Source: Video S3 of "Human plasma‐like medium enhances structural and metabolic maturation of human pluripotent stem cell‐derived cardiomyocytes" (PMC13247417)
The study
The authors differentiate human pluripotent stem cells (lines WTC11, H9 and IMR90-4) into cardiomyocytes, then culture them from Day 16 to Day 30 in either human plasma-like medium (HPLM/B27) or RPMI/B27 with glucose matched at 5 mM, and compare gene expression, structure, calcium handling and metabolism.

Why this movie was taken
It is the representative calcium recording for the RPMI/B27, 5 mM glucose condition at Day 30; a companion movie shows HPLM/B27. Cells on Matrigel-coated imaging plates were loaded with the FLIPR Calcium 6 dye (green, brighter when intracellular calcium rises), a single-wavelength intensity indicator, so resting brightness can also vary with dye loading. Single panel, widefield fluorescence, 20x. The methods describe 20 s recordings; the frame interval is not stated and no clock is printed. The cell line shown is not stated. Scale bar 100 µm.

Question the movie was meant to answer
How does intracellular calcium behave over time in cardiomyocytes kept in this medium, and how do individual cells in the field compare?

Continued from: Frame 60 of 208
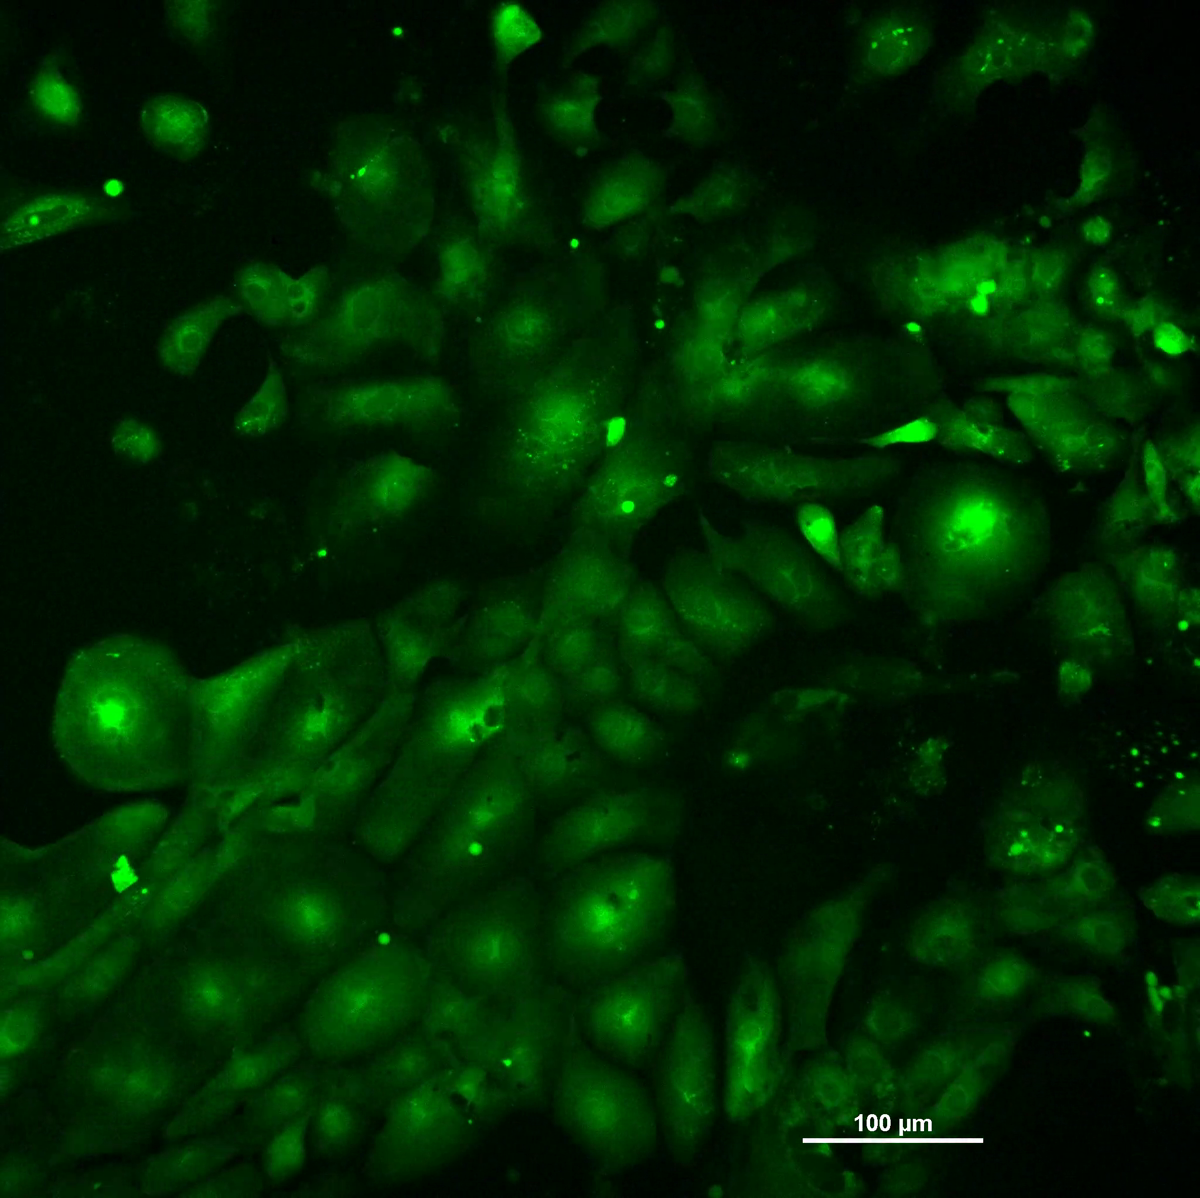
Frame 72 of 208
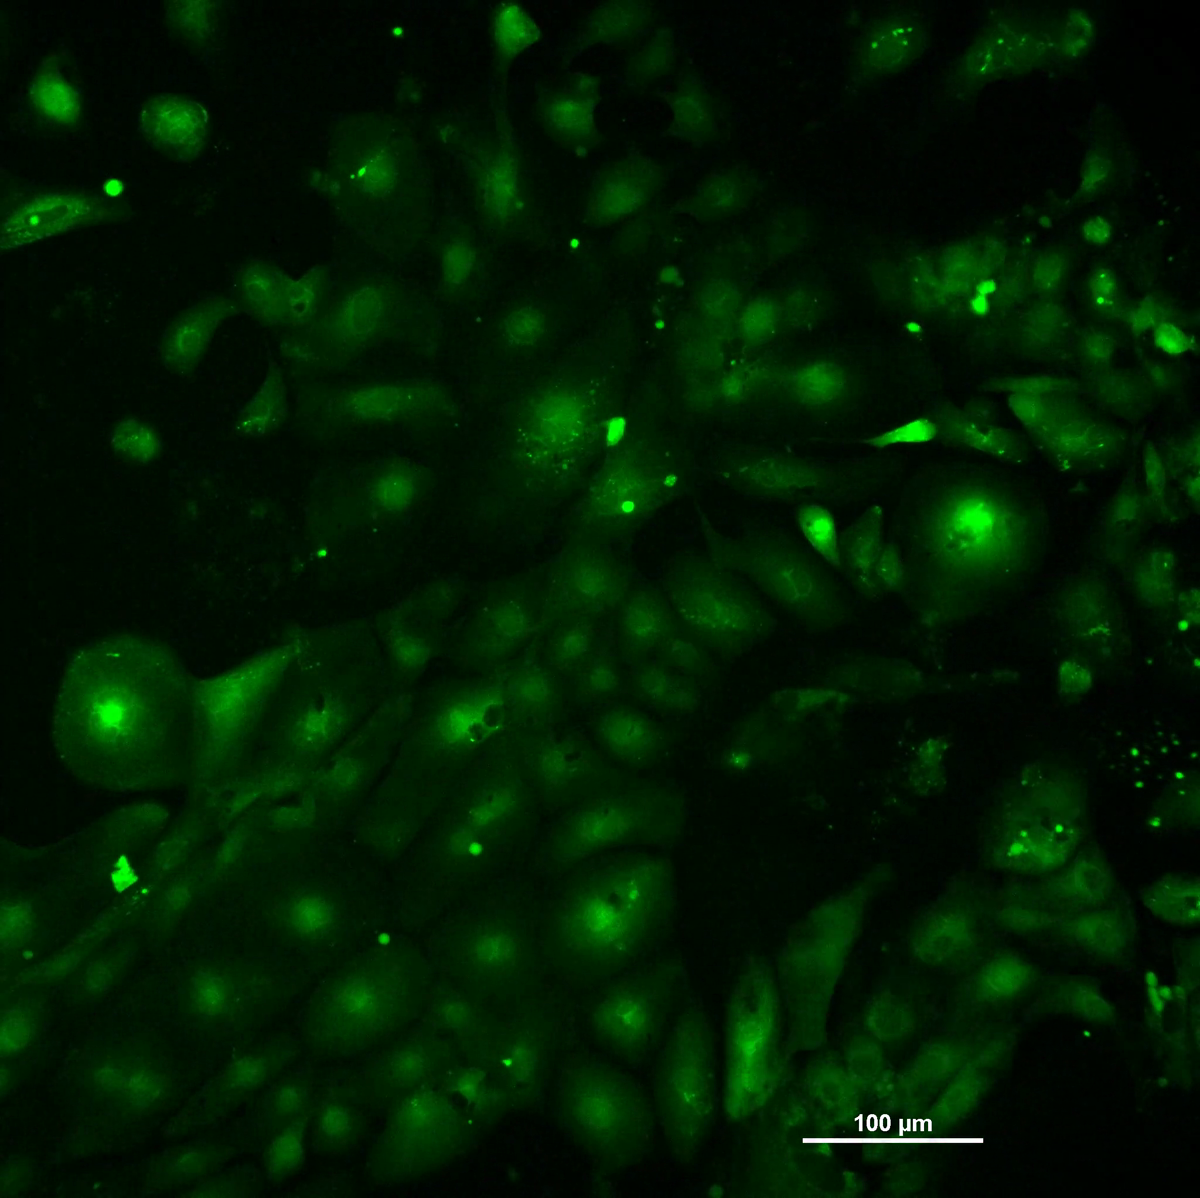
The sheet clears its fourth calcium transient and reaches a low phase without firing again by frame 72. Calcium 6 signal peaks near frame 62, declines visibly by frame 66 and changes little after frame 70, so this early beat recovers over roughly a second if the movie spans 20 s. Paired-beat behaviour would predict a long pause now, but the preceding short interval was about 13 frames, so this stretch cannot yet test it.

The crowded upper cluster and its large round neighbour fade with the sheet, keeping the coupled group intact. As the outer cytoplasm dims, round nuclear regions stand out. Nuclear calcium may lag because it must leave through nuclear pores before SERCA or the exchanger can remove it, although cell thickness or dye retained in the nucleus could look similar.

The lower cluster clears as well, then fires again ahead of the sheet: its outermost myocytes rise at frame 71 and the rest by frame 72. This repeats the lead seen before the second and third beats and suggests a new impulse is already approaching the sheet. The far-edge cell that led the fourth beat also fires at frame 71; two other isolated cells there stay silent.

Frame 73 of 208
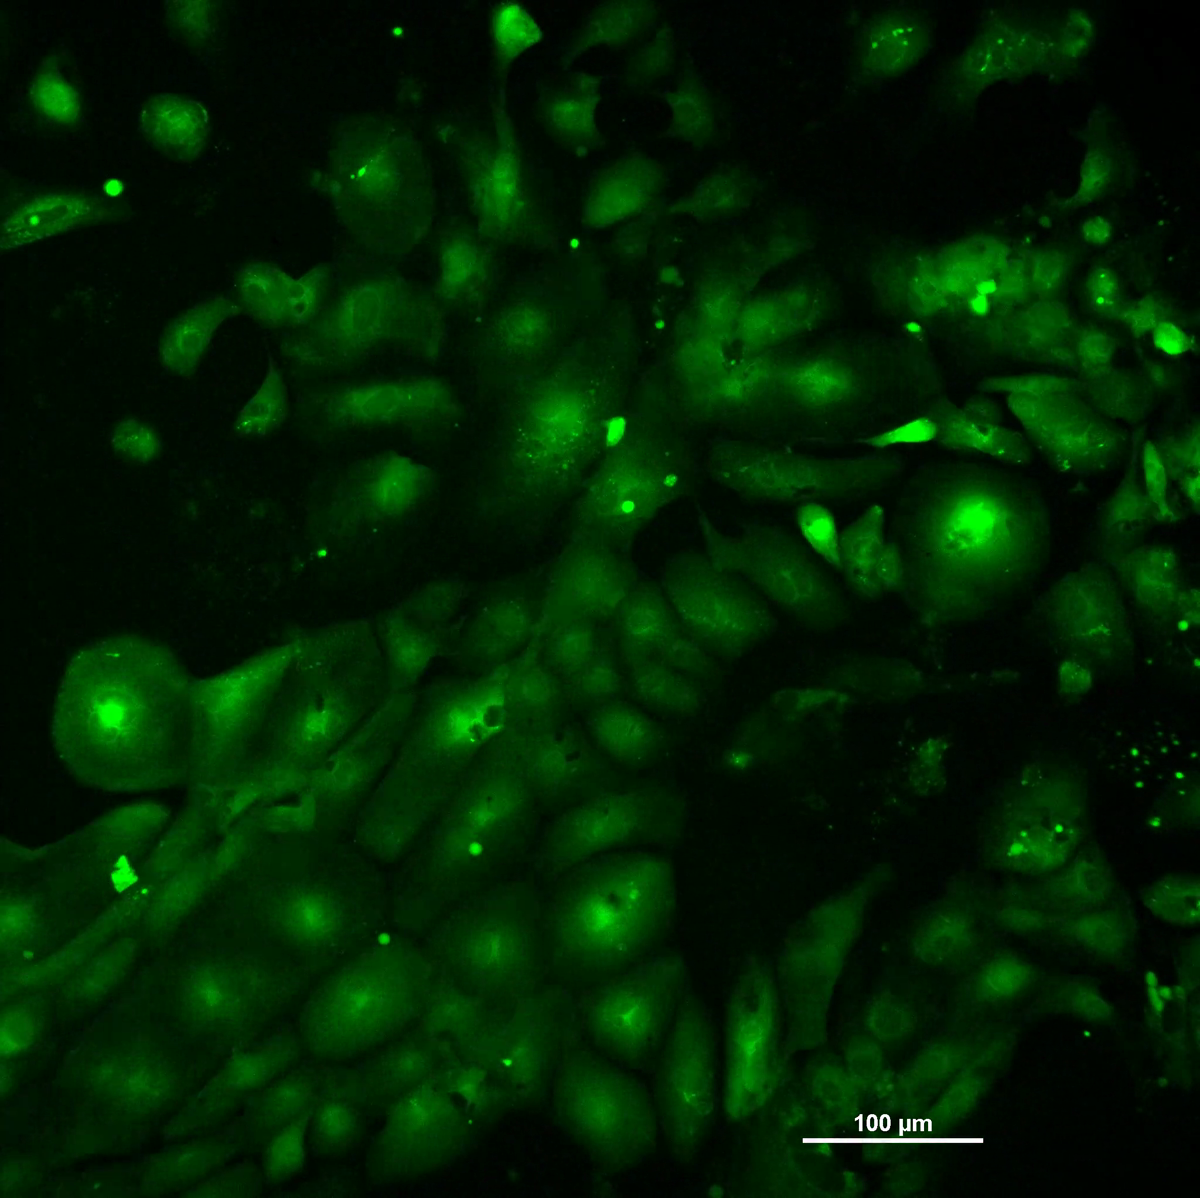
The sheet fires its fifth beat: from frame 72 to 73, Calcium 6 signal jumps through the outer cytoplasm of most of its myocytes, as expected when an action potential triggers sarcoplasmic reticulum release. The cells above it and the crowded upper cluster rise within the same frame. The large round cell brightens out to its margin, and several smaller cells around it rise too, as do the triangular cell at the sheet's edge and its large round neighbour.

This upstroke comes about 13 frames after the fourth, roughly 1.25 s if the movie spans 20 s. Two short intervals in a row weaken my paired-beat idea, which predicted a long pause here. The earlier 27-frame gap is about twice the short interval, so a fairly regular pacemaker may have missed one beat or failed to conduct it, though a transient slowing remains possible.

The lower cluster, already up one to two frames earlier, does not rise further. It has now led at the second, third and fifth beats but not at the first and fourth. Some impulses therefore probably come from its side of the gap and others from elsewhere.

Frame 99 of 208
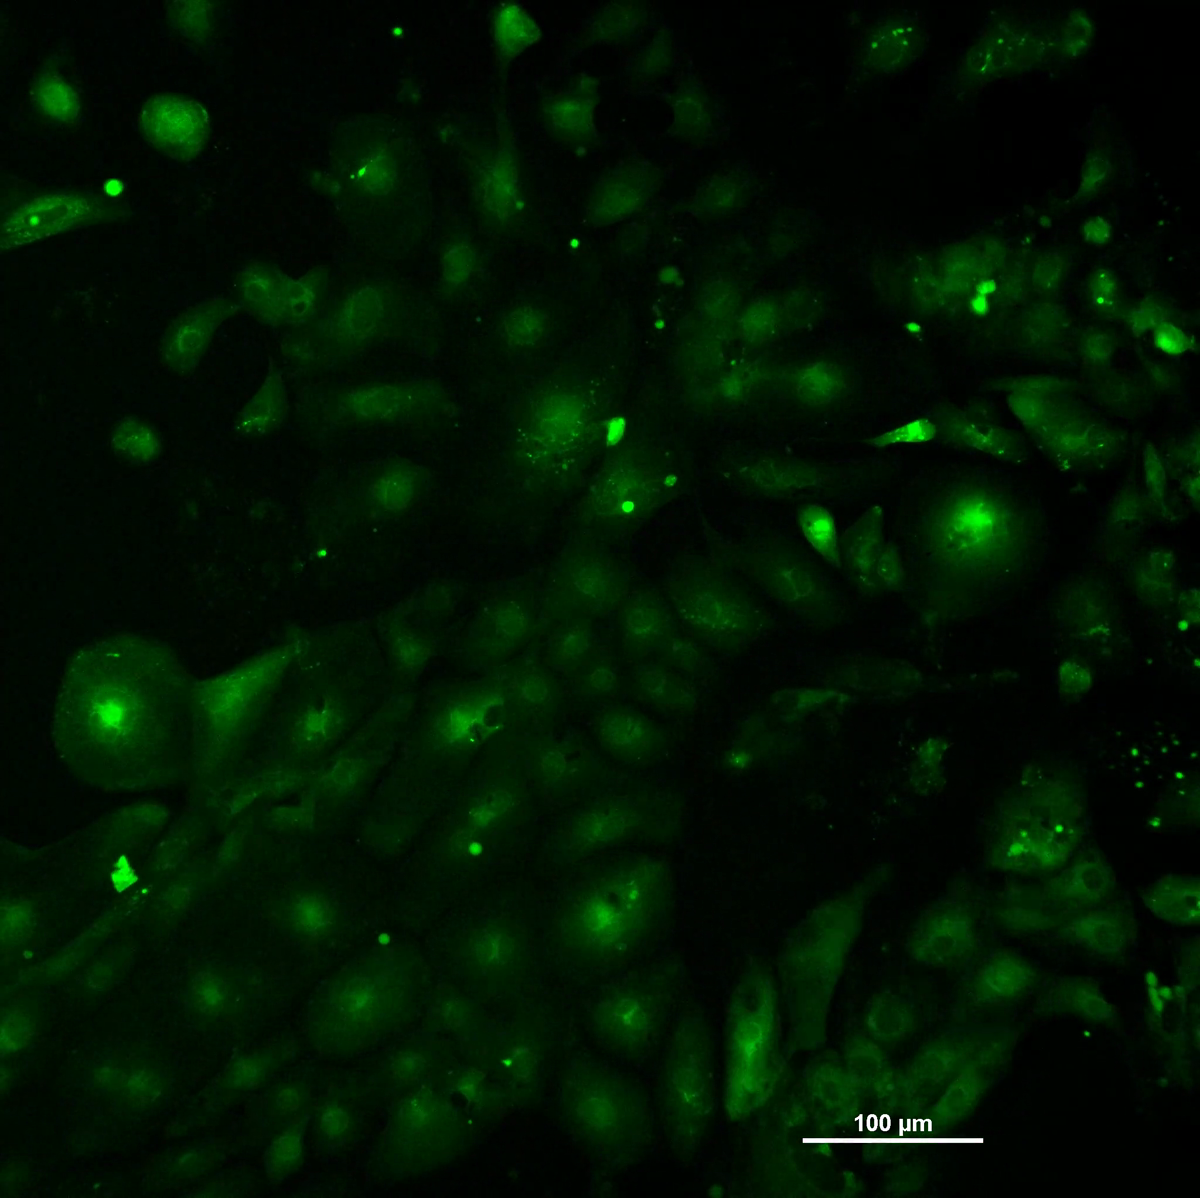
The sheet clears its fifth calcium transient and then pauses, with no new beat by frame 99. Calcium 6 signal stays high at frame 77, falls clearly by frames 82 and 86, and is low from about frame 90, in the crowded upper cluster and large round cell too. A beat on the 13-frame rhythm was due near frame 86, but none appears anywhere in the sheet or lower cluster, and the far-edge cell that had led recent beats rests as well. If an impulse was blocked, it was blocked outside the field; a pacemaker that paused fits equally.

The lower cluster breaks the silence. At frame 98 its outermost myocytes rise, and by frame 99 those nearest the gap follow, their cytoplasm forming rings around darker nuclei. Calcium release thus advances across roughly 100 to 150 µm of the cluster toward the sheet in about 0.1 s, if the movie spans 20 s. Its earlier leads began near frames 18, 45 and 71, so this side fires first about every 27 frames.

The round isolated far-edge cell fires alone at frames 74 and 95, about 21 to 25 frames after each previous beat, so it cycles calcium spontaneously without the sheet.

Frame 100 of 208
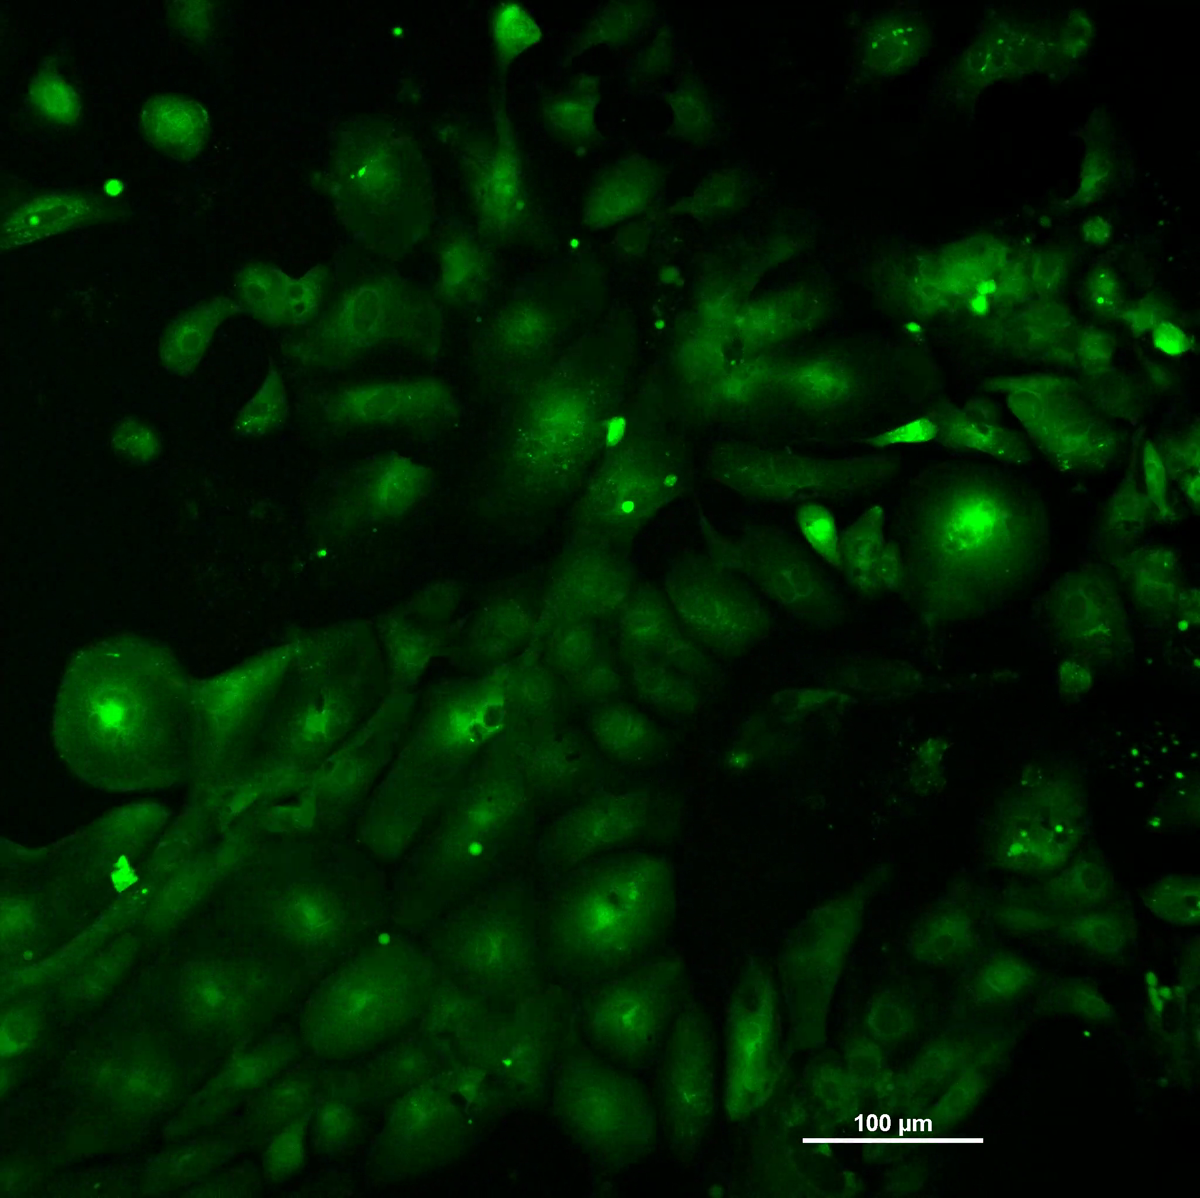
The sheet fires its sixth beat and ends the pause. In one frame Calcium 6 signal spreads through the outer cytoplasm of most of its myocytes, consistent with an action potential triggering sarcoplasmic reticulum release in coupled cells. The cells above it, the crowded upper cluster, the large round cell and smaller cells around it all rise too, as do two of the compact bright cells, so the same coupled group responds after the long rest.

The order is now clear: outer lower cluster at frame 98, inner lower cluster at 99, sheet at 100. A wave that starts in or beyond the cluster's outer edge and crosses the gap explains this better than an independent rhythm there. The one-frame step into the sheet, over a short distance, points to weak coupling or a small group of cells driving a much larger one, though contacts across the gap are hard to see.

This upstroke comes 27 frames after the fifth, about 2.6 s if the movie spans 20 s, and the cluster-led series (18, 45, 71, 98) is equally regular. The beat between these leads is the one that is sometimes missing. The far-edge cell that led earlier beats now rises with the sheet.

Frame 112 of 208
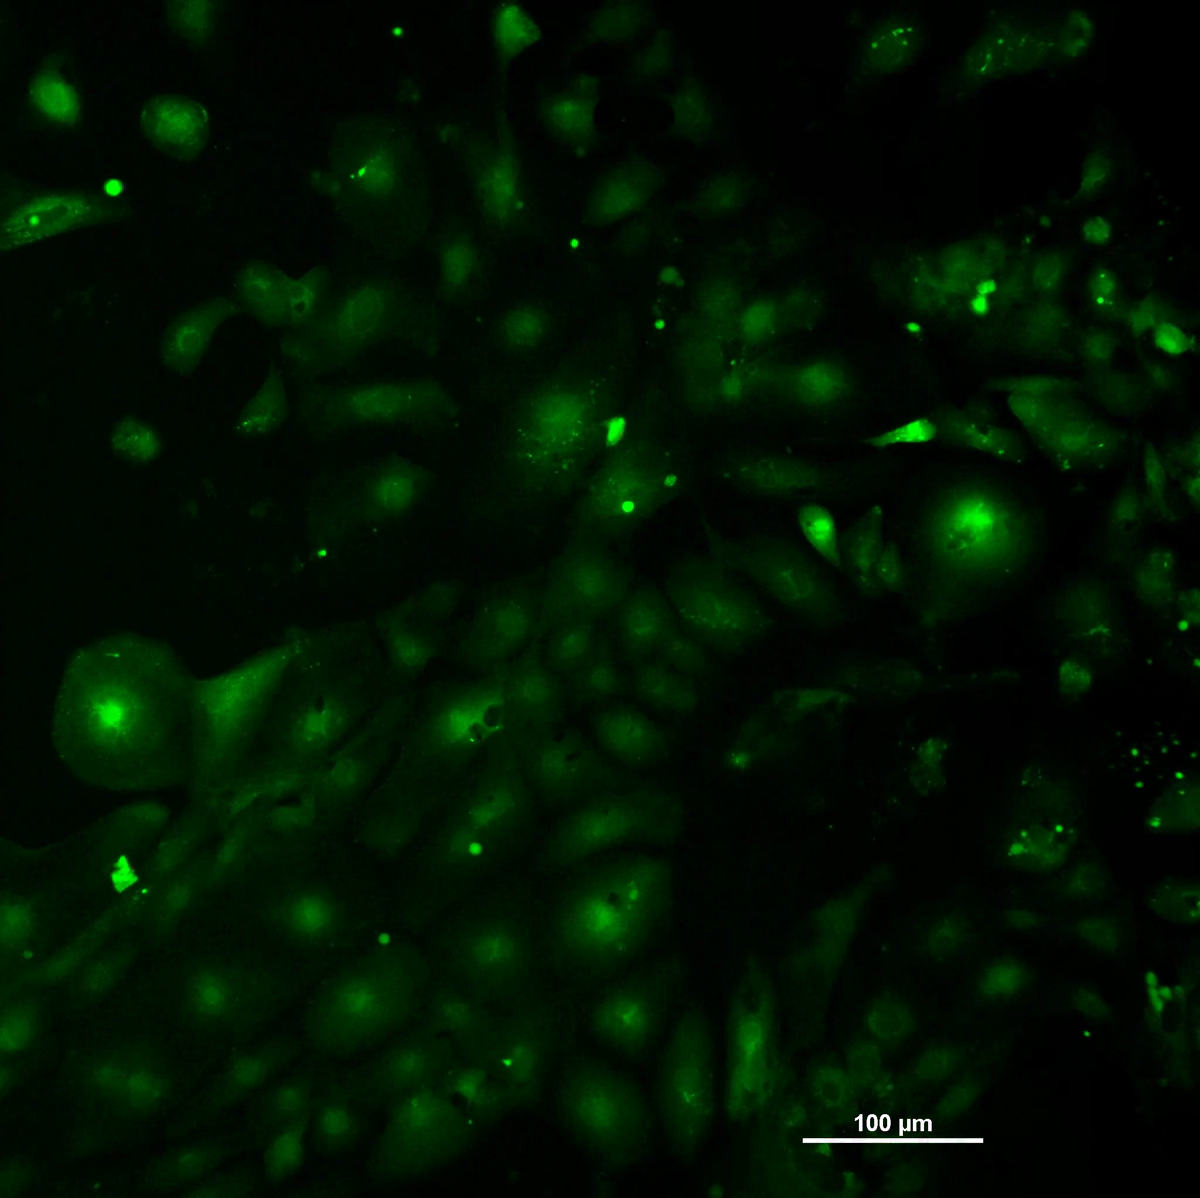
The sheet clears its sixth calcium transient and returns to a low phase. Calcium 6 signal stays high through about frame 104, falls clearly by frame 106 and changes little after frame 110. The outer cytoplasm dims most, as in earlier recoveries. No beat has come 12 frames after the upstroke, so one on the 13-frame rhythm is only now due.

One cell in the group above the sheet shows a late, local calcium rise: a round region brightens from frame 101, reaches about three times its resting signal near frame 104 with a smaller spot beside it that joins it by frame 106, and fades by about frame 110. Both stay in place, and neighbours do not flare with them. The same region showed smaller late rises after the fourth and fifth beats. Extra sarcoplasmic reticulum release or slow calcium entry into a nucleus could cause it, but a nucleus filling passively should do so after every beat alike; a contracting cell moving into focus could also look similar.

The lower cluster dims ahead of the sheet, as expected because it fired first and its transients are somewhat briefer.

